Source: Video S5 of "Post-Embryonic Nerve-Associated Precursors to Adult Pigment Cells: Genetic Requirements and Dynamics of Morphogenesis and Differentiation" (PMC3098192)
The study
The authors ask where the precursors of adult melanophores (the fish counterpart of melanocytes) are found after embryonic development, and how these cells behave while the larval pigment pattern changes into the adult one. They use marker analyses, dye labelling, mutants and time-lapse imaging.

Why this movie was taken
It is a low-magnification overview of GFP-expressing cells in an isolated, cultured trunk from a Tg(mitfa::GFP) larva. The caption does not give the genetic background (wild-type or mutant). GFP is driven by the mitfa promoter and marks cells of the melanophore lineage, including possible shared precursors of melanophores and iridophores. Xanthophores, another pigment cell type, autofluoresce weakly in this channel, especially around the nucleus. Single greyscale panel, lateral view; opening labels mark dorsal, horizontal myoseptum, ventral and anal fin (lower edge). About 18 h of imaging, with frames every 20 or 30 min according to the methods; the sequence loops three times. No clock or scale bar visible in the frames supplied.

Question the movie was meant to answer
What do mitfa::GFP+ cells on the flank do over time, in position and shape, and how do they compare with xanthophores?

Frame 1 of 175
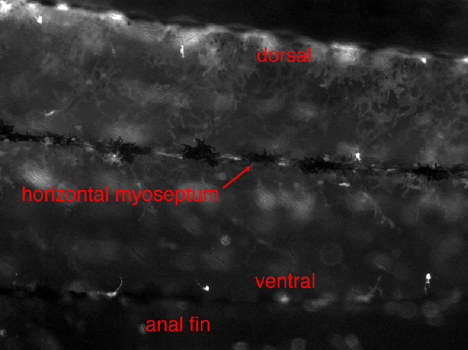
This is the flank of a larval zebrafish as its first pigment pattern gives way to the adult one. In earlier work, many adult melanophores were traced not to embryonic melanophores but to neural-crest-derived precursors kept in reserve, probably along peripheral nerves, which later spread to the skin, differentiate and make melanin. Mitfa is the transcription factor that directs crest cells toward the melanophore fate, so mitfa::GFP picks out this lineage before pigment appears, though some labelled cells may still be able to become iridophores. Culturing the trunk lets individual cells be followed to see whether they travel, extend processes or stay put.

At the start, differentiated melanophores line the horizontal myoseptum as dark, branched cells, because melanin blocks the light; they are probably the larval lateral stripe. Brighter, unmelanized cells, probably mitfa::GFP+, lie between and beside them, with others scattered near the dorsal margin and above the anal fin base. Several are compact or spindle-shaped with one or two thin processes, a form compatible with migration, but one frame cannot show movement. The dim, broad, lacy cells over the dorsal flank are probably autofluorescent xanthophores, a useful comparison population; the hazy patches are out of focus and cannot be assigned.

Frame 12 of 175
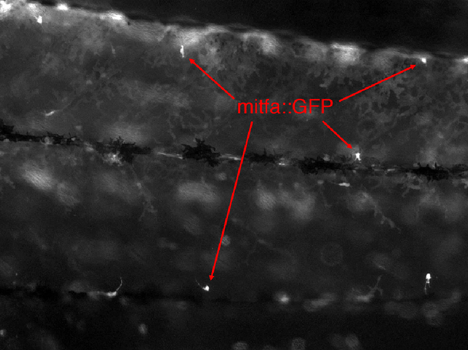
The cells have not visibly changed: each lineage cell, melanophore and xanthophore keeps its position and outline, down to the fine processes. This is probably the opening image held for labelling, so the stillness says nothing about whether the cells can move.

The authors' arrows do settle some identities. Mitfa::GFP+ cells sit at the dorsal margin (two marked), just dorsal to the melanophore row at the horizontal myoseptum, and at the anal fin base. All four are compact, bright and without visible melanin, as expected of precursors or early melanoblasts, although the reporter alone cannot exclude a shared iridophore potential. Unpointed bright cells of similar form, such as the one with a trailing process above the anal fin base, probably belong with them. The thin, dimmer streaks between the melanophores are not marked, so my earlier assignment of those to the lineage is less secure. In other work a major lateral line nerve runs along the myoseptum, a possible precursor source, but no nerve is labelled here.

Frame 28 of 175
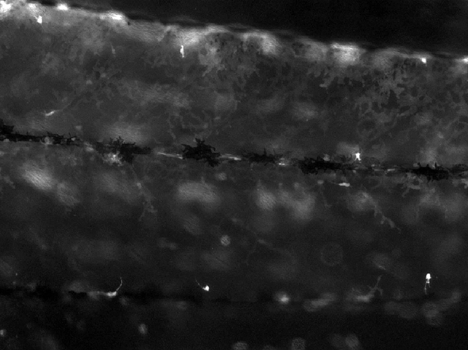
The cells still show no change: the GFP+ cells, the melanophores and the finest processes keep the same positions and outlines, so this is probably still the held opening image and serves as the baseline for later movement.

The authors' labels now confirm that the dim, lacy cells of the dorsal flank include xanthophores, with three marked between the dorsal margin and the myoseptum. Their broad, branched spread suggests differentiated cells already settled beneath the skin, unlike the compact, bright mitfa::GFP+ cells. Their weak signal is autofluorescence, probably from pteridine pigments, so it does not report mitfa promoter activity. That makes brightness and shape together the practical way to separate the two populations. The faint, branched cells ventral to the myoseptum remain unassigned: they could be xanthophores or lineage cells with little GFP.

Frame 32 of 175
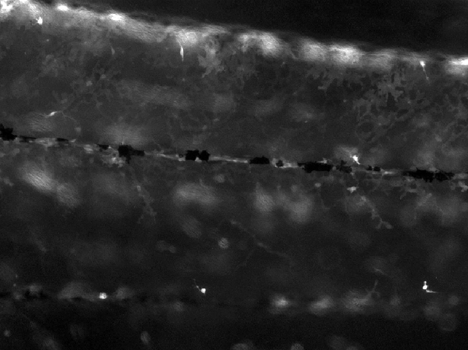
The time-lapse is now running, and the mitfa::GFP+ cells turn out to be motile in shape within an hour or two. At the dorsal margin, one compact cell sends a thin process ventrally and another lengthens the same way. At the anal fin base, one cell loses its long process and rounds up, while another shifts its body ventrally and swings its process sideways, as a cell does when it probes before moving. The spindle cell below the myoseptum shortens into an irregular form. Net displacements are still small, so this is exploration more than migration. The lacy xanthophores keep their outlines, which argues against general tissue distortion.

The melanophores changed fastest: within a single interval their dark, branched areas shrank to compact blocks, the largest star-shaped area to less than half, and then held. This is probably melanosome aggregation, transport along microtubules toward the cell centre, perhaps triggered by isolation and culture. Illumination is a less likely trigger, because in younger larvae light-driven aggregation failed in isolated tails and after eye removal [PMC3906139]. Process retraction remains possible, because only melanin is visible.

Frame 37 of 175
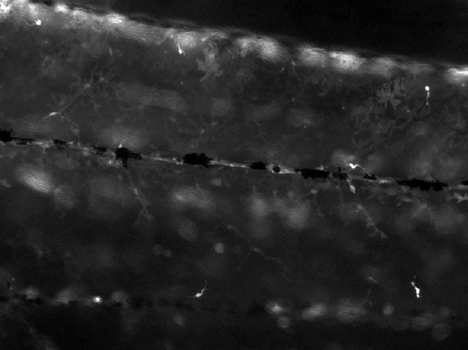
One mitfa::GFP+ cell has now turned exploration into migration. At the dorsal margin, the cell with the thin ventral process moves its body steadily ventrally, by a few body diameters, and leaves the margin with the process still pointing ahead. It moves past nearly stationary xanthophores, well beyond the slight drift of the trunk. A leading process held in one direction while the body follows is probably polarised crawling, with actin-driven extension in front and contraction behind, though neither is visible.

Its relatives mostly remodel. The other process-bearing dorsal cell shortens its process. One cell at the anal fin base rounds up, then regrows dorsal processes and becomes a spindle, while its neighbour swings its process to a new dorsal heading. The cell just above the myoseptum stays anchored but sends a long process down to the melanophore row, and the spindle cell just below the row throws a process up to it. Motility therefore differs between lineage cells, perhaps through local cues or state of differentiation. Xanthophores hold their outlines. Melanophores hold their places, but the dark area of the largest has already re-expanded by about 40% while a neighbour's shrinks a little further, so melanin responds cell by cell.

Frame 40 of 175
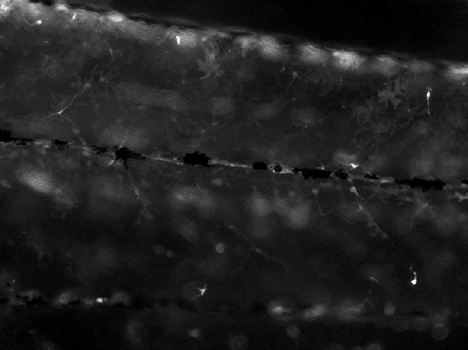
Migration has spread to several mitfa::GFP+ cells, and they do not share one heading. The cell that left the dorsal margin keeps travelling ventrally, its round body drawing out into a spindle behind an advancing process, as if contractile pulling brings the rear up after the front extends. The other process-bearing dorsal cell reverses this: its body follows its dorsal process back toward the margin. At the anal fin base, one cell also moves dorsally, extending its process before its body follows, while its neighbour sprouts several short processes but hardly travels.

A dimmer, slender cell beneath the dorsal margin moves ventrally too and ends with short branches; it is probably a weakly labelled lineage cell. The cell above the myoseptum stays put, and its long process thins but still reaches the melanophore row.

Opposite headings near the same margin argue against tissue drift and suggest locally steered or exploratory crawling. Xanthophores keep their outlines, and melanophores hold their places.

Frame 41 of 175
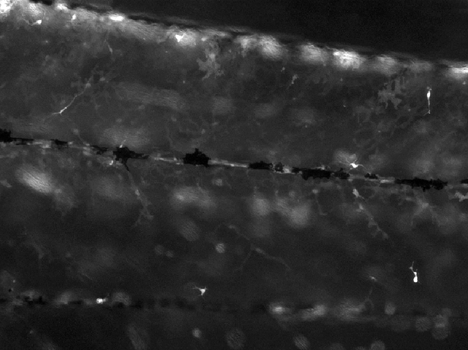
The mitfa::GFP+ cells mostly remodel their processes in this single interval and make little net progress, so their crawling looks intermittent. The cell that left the dorsal margin pauses with its ventral process still extended, and the process end now looks thicker, perhaps a new adhesion or cytoplasm flowing forward. The cell that turned back toward the margin shortens into a broader, compact form. Near the anal fin base, one cell shortens its dorsal process while keeping a sideways one, and its neighbour stays nearly in place. The cell just above the melanophore row shortens the long process that had reached the row. On the dorsal flank, the slender cell above the myoseptum loses the link to its ventral side branch as its body starts to stretch into the opposite process. The far part of that branch stays behind as a dim piece, so it may belong to a separate cell that had only been touched.

One melanophore at the myoseptum broadens by about half along the row while the large melanophore beside it barely changes. It had been as broad one interval earlier, so this looks like melanosomes shuttling in and out of a stationary cell more than a new, lasting spread; process regrowth remains possible. Xanthophores keep their general outlines.

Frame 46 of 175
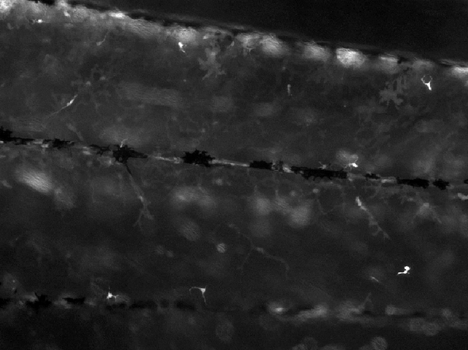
The mitfa::GFP+ cells are reversing polarity, so their crawling does not commit to one heading. The cell that had travelled ventrally from the dorsal margin first holds its position while its dorsal tip lengthens and forks. It then withdraws its ventral process and pulls its body back toward the margin. The cell that had returned to the margin does the opposite, extending a ventral process and starting after it. Such switches probably reflect a new protrusive front being built before the old one is given up.

Near the anal fin base, one cell drops its dorsal process, sprouts several in its place, then elongates and shifts along the body axis. Another becomes multipolar, while its neighbour lengthens its processes around a fixed body. In a long, thin cell on the dorsal flank, the bright body slides dorsally along its own axis.

At the myoseptum, the large compact melanophore now spreads a jagged edge without moving, consistent with melanosome dispersal. Xanthophores still keep their outlines, though the lacy ones are fainter, so these reversals are not tissue drift.

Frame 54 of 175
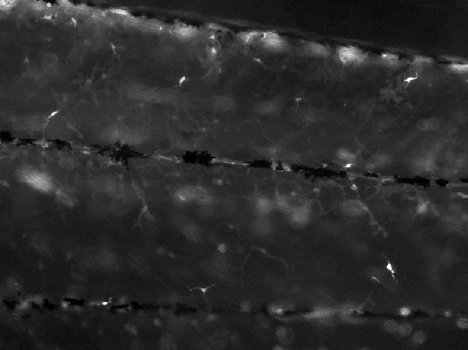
The mitfa::GFP+ cells now make longer journeys, still by crawling behind changing processes. The cell that had just started away from the dorsal margin extends a ventral process, follows it several body diameters, then shortens into a compact form. The forked dorsal cell turns along the body axis, and so does the brightest cell above the anal fin base, which passes through a multipolar stage before realigning dorsoventrally. Its neighbour on the ventral melanophore row flattens along the row, while another holds its body fixed.

In two elongated cells, the body slides along an existing process, one ventrally and one dorsally, both toward the myoseptum. More GFP+ cells appear beneath the dorsal margin, some trailing out of it behind ventral processes, so emigration contributes, though rising reporter or focus could add to it.

The large melanophore loses its dark ventral extension but keeps its place, consistent with melanosome withdrawal or process retraction. Xanthophores stay put: a pair of star-shaped ones keeps every arm, while the lacy network near the margin grows fainter without moving.

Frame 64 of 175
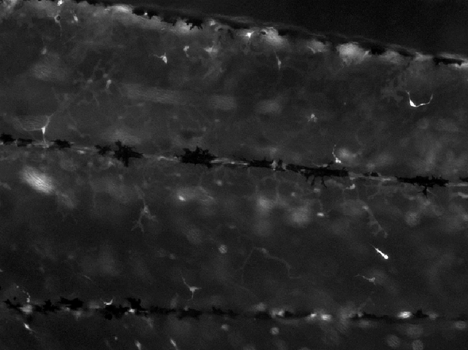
The mitfa::GFP+ cells continue crawling in bouts of stretching, body advance and re-polarisation. The brightest cell beneath the dorsal margin passes ventrally beside a stationary xanthophore, then replaces its ventral process with two diverging ones, probably competing protrusive fronts. A dimmer cell nearby draws out dorsoventrally, moves ventrally and contracts into a compact form with short processes. Another instead returns dorsally behind a process, and the brightest cell above the anal fin base shortens, bends and then moves dorsally, so headings remain mixed.

The myoseptum is not a fixed stop: one cell slides along its process to reach it, while the previously anchored cell extends a dorsal process and shifts its body away. GFP+ cells also appear ventral to the lower melanophore row, by migration or a change in focus.

Melanophores along the myoseptum show broader, spikier dark areas without relocating, probably through melanosome dispersal. At the ventral row, small, round, very dark bodies behave differently: they appear, change place and merge with the row from one interval to the next. They could be rounded melanophores or melanin carried by scavenging cells such as macrophages; nothing here labels them.

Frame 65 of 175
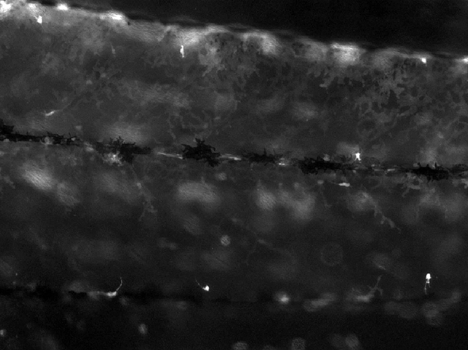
The cells have not jumped back within one interval. The movie has looped to its opening time point, with mitfa::GFP+ cells again at the dorsal margin, just above the myoseptum and near the anal fin base, as at the start. The change is therefore not biology, but it sets the end of the culture beside its beginning.

Over about 18 h, more mitfa::GFP+ cells came to occupy the flank between the dorsal margin and the myoseptum. This fits the dispersal already seen, though rising reporter or focus could add to the count. Melanophores along the myoseptum kept their stations, and their branched starting form shows that the late spreading largely restored it: the biggest dark area ended close to its opening size.

Xanthophores did not travel. A star-shaped pair dorsal to the myoseptum kept the same arms from start to end. The broad, lacy ones nearer the margin were much fainter by the end; fading autofluorescence or thinning arms could explain this, and focus probably less so, because small bright points among them stayed fairly sharp. The ventral melanophores start blurred, so focus probably contributed to their apparent late broadening.

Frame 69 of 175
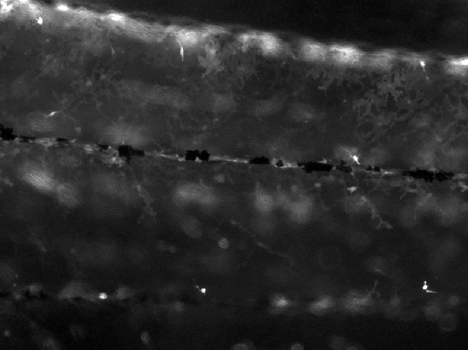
The melanophores respond first and the mitfa::GFP+ cells more gradually, in this second pass through the same opening time points, so it refines the order of events but is not an independent repeat. Along the myoseptum, the branched dark areas collapse within the first real interval and then barely change. Their fixed stations still favour melanosome aggregation over cell movement. One star-shaped area resolves into two adjacent blocks, either two overlapping cells or two melanosome clusters in one cell.

The mitfa::GFP+ cell at the dorsal margin stays compact at first, then extends its thin ventral process, with the body barely moving: protrusion precedes the migration described earlier. Near the anal fin base, one cell quickly withdraws its long process. Another develops a second swelling in its ventral process, and the bulk of the body then shifts into it, probably by cytoplasm or the nucleus being pulled forward. Nearby xanthophores largely keep their outlines.

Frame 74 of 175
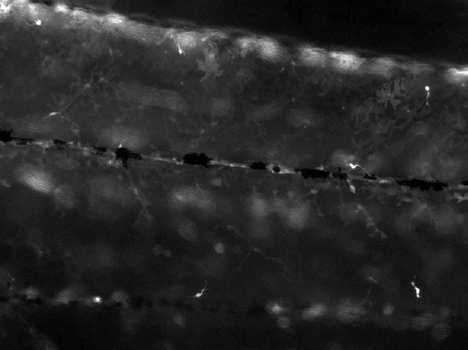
The mitfa::GFP+ cell leaving the dorsal margin now crawls persistently: its body advances ventrally in nearly every interval, outpacing the slight trunk drift, while the process stays ahead of it. The process ends up beaded and finely branched, perhaps as cytoplasm flows forward and the tip probes for adhesion sites.

Just ventral to the myoseptum, a probable lineage cell behaves differently. It throws a dorsal process up to the melanophore row within one interval, then straightens and thickens with its body held below, so extension need not lead to travel. The cell above the row keeps short processes until near the end, when a long, thin one appears and reaches down to the row. Near the anal fin base, one cell rounds up before regrowing dorsal processes and becoming a spindle, as if discarding one polarity before adopting another.

The two melanin blocks I separated earlier rejoin into one spiky area about 40% larger than the compacted one, favouring melanin redistribution within fixed cells, although overlapping neighbours remain possible. Nearby xanthophores remain in place.

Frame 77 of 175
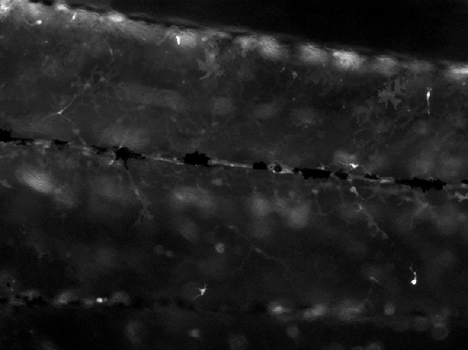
The mitfa::GFP+ cells again crawl in opposite directions, and this second look at the same culture period shows that the body follows the process in steps. In the cell that left the dorsal margin, the round body first spreads into its ventral process, then draws out into a smooth spindle farther ventrally. Its beaded process becomes a thin, straight leader, consistent with forward cytoplasmic flow and rear contraction. Nearer the middle of the margin, another cell stretches and then gathers its body at the dorsal end, reversing its heading. Beneath the margin, the dim, slender cell advances ventrally and branches.

Near the anal fin base, one cell compacts, then moves dorsally beneath a lengthening process. Its neighbour replaces one long process with several short ones and hardly travels, probably while polarity is unsettled. The process that the cell above the myoseptum had sent to the melanophore row thins but still reaches it, so any contact there lasts at least three intervals without drawing the body after it.

Nearby xanthophores and melanophores stay put, which rules out tissue drift as the cause of these opposite movements.

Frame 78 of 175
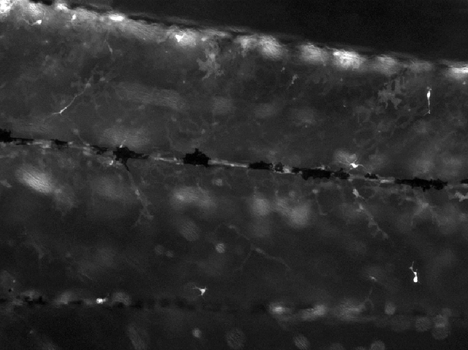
One melanophore at the myoseptum spreads its melanin while staying in place. Its compact dark area lengthens by about half, toward both neighbours along the row, within one interval. It had been equally long one interval before the frame where this step begins, so its melanin is moving in and out, not simply starting to disperse. Such quick, reversible change on both sides of a fixed centre suits melanosome transport better than cell migration or process growth. The small ring-like melanin patch beside it hardly changes, while the gap between two melanophores farther along narrows, so the response is uneven and not quite confined to one cell. This is the same culture moment seen in the first pass, so it is not a repeat.

The mitfa::GFP+ cells mainly revise processes. The ventral crawler near the margin pauses as its process end becomes a brighter bead, perhaps from forward cytoplasmic flow. A cell near the anal fin base shortens its dorsal process but keeps a sideways one. The slender cell above the myoseptum parts from its side branch, whose far end persists, so this may be a lost contact with a neighbour and not a pruned process. Another, dimmer cell beneath the dorsal margin becomes more irregular. Xanthophores hold their places.

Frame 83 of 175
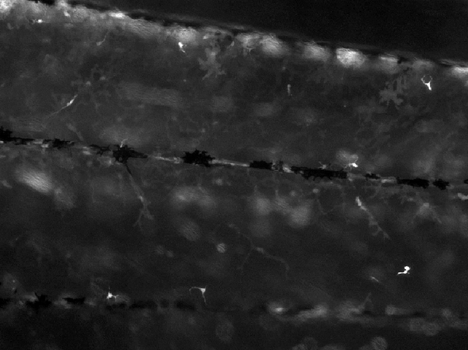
The mitfa::GFP+ cells reverse by turning their old rear into a new front, a detail this second look at the same culture period adds. The ventral crawler near the dorsal margin first stays put with its leading process still fully extended, while its trailing dorsal tip lengthens and forks. Only then does it withdraw the leading process, and its body moves dorsally in the last two intervals. The new front is thus established before the old one is lost, probably with contractility then moving to the former front.

Near the anal fin base, one cell gathers its body dorsally, becomes star-shaped, then stretches along the body axis before compacting beside its starting place. Another cell at the margin extends a ventral process before its body follows, while one long dorsal cell slides its body dorsally along an existing process.

The large myoseptum melanophore grows spiky gradually, and a neighbouring dark area separates into two, so melanin dispersal is not uniform. The ventral melanophores look sharper, but focus probably contributes. Nearby xanthophores hold their places, though the lacy ones are fainter.

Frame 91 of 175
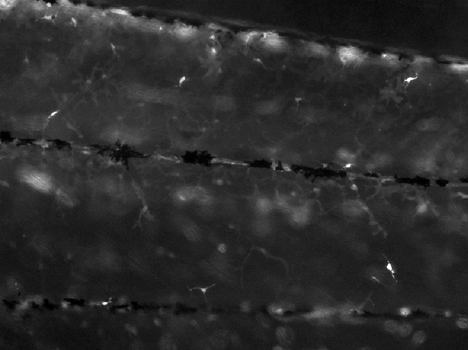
The mitfa::GFP+ cells combine extension with body transport, and this second look at the same culture period shows how closely the two are coupled. In the cell leaving the dorsal margin, the ventral process is rebuilt again and again while the body follows in nearly every interval, by about half a body length each time, before it gathers into a compact form. The brightest cell above the anal fin base first stretches along the body axis, becomes three-lobed, then rebuilds itself as a dorsoventral spindle.

Other cells extend processes from the margin and their bodies then separate ventrally, so at least part of the increase in cells there is true emigration. In two elongated cells, the bodies slide toward the myoseptum from opposite sides.

The large melanophore's dark ventral extension vanishes within about two intervals, leaving a faint strand along its path. That strand has its own bright centre, which slides ventrally along it, and a branched end that stays fixed. It is therefore probably a neighbouring cell, a xanthophore or a weakly labelled lineage cell, and does not show whether the melanophore withdrew melanosomes or the process itself.

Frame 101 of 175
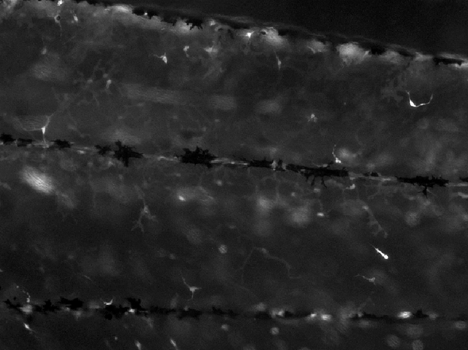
The mitfa::GFP+ cells use different step orders, which this second look at the same culture period makes clear. The brightest cell beneath the dorsal margin crawls ventrally past a stationary xanthophore behind a short process, and only in the last two intervals swaps it for two diverging ones, so polarity can switch abruptly. The dimmer cell nearby extends dorsally first, then streams ventrally and contracts. Just above the myoseptum, a cell lengthens a dorsal process over several intervals before its body follows. The brightest cell above the anal fin base holds processes at both ends, withdraws the ventral one and rounds up, then streams into the dorsal one that was there all along.

Melanophores along the myoseptum sprout ventral spikes progressively from fixed centres, favouring melanosome dispersal into processes, though process growth remains possible. On the ventral row, round dark bodies about the size of a GFP+ cell body change position between intervals, so some melanin there does relocate, as rounded melanophores or as pigment inside scavenging cells.

Several GFP+ cells below the ventral melanophore row appear almost together as that row sharpens, so a focal shift now seems likelier than the migration I had left open.

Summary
Mitfa::GFP+ cells of the melanophore lineage moved over the larval flank among differentiated pigment cells that largely stayed put. A process extended, the body followed or slid into it, and a new front often replaced the old one. This suggests actin-driven protrusion and rear contraction, though neither was labelled. Times assume about 30 min per frame after the held opening image.

Melanin in the myoseptum melanophores compacted within the first interval, and by about 1.5 h (frames 32, 69) lineage cells were probing. At 4–5.5 h (frames 37–40, 74–77), cells left the dorsal margin or returned to it, and another moved dorsally near the anal fin. Around 8.5 h (frames 46, 83) several reversed. From 12.5 to 17.5 h (frames 54–64, 91–101), journeys lengthened, GFP+ cells appeared across more of the dorsal flank, and melanophores along the myoseptum regained spiky outlines at fixed stations. Small, round, dark bodies shifted along the ventral row near the end. Later passes through the loop replay the same culture, so they are not independent repeats.

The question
Partly. Many mitfa::GFP+ cells change shape within hours, between round, spindle-shaped and multipolar. Some travel several body diameters ventrally, dorsally or along the body axis, while others only remodel their processes (frames 37–64, repeated at 74–101). Xanthophores are broader and dimmer and hold their places. A star-shaped pair on the dorsal flank keeps the same arms throughout, while lamellipodium-like or process-led travel is seen only in the bright cells. Opposite headings beside them rule out tissue drift as the main cause.

The lacy xanthophores near the margin fade late, so their fine outlines cannot be judged to the end. The dim, branched strands below the myoseptum remain unassigned. The movie does not establish what the cells become, whether they divide, what guides them or whether they come from nerves. The unstated genotype and the cultured trunk also limit extension to normal larvae.

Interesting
1. Melanophores compact their melanin within one interval, then spread it slowly and unevenly without relocating; the largest ends near its starting size (frames 32, 41, 64). Another cultured trunk of the study (Video S10) shows the same early compaction. This probably reflects melanosome aggregation and redispersal in response to culture. Light is a weaker candidate, since light-driven aggregation failed in isolated tails of younger larvae [PMC3906139]. I am fairly confident of melanin redistribution, but not of its cause. A membrane label would exclude process retraction; changing illumination or adding noradrenaline blockers would test the trigger.

2. Lineage cells reverse by turning the rear into a new front. In the clearest case the new front forks before the old one is withdrawn (frames 46, 83), and some bodies slide along existing processes (frame 91). Cells may be sampling their surroundings without a stable directional cue. The behaviour is clear, the interpretation tentative. Actin, myosin and nuclear reporters, with tracking in intact larvae, would test it.

3. GFP+ cells accumulate beneath the dorsal margin (frames 54–64). Several visibly emigrate (frames 37, 54, 91), as labelled cells also do in Video S10, so the margin is a likely entry point. I am moderately confident, since focus and rising reporter also contribute. Photoconverting margin cells and imaging through depth would separate migration from new expression, and longer tracing would show their fate.

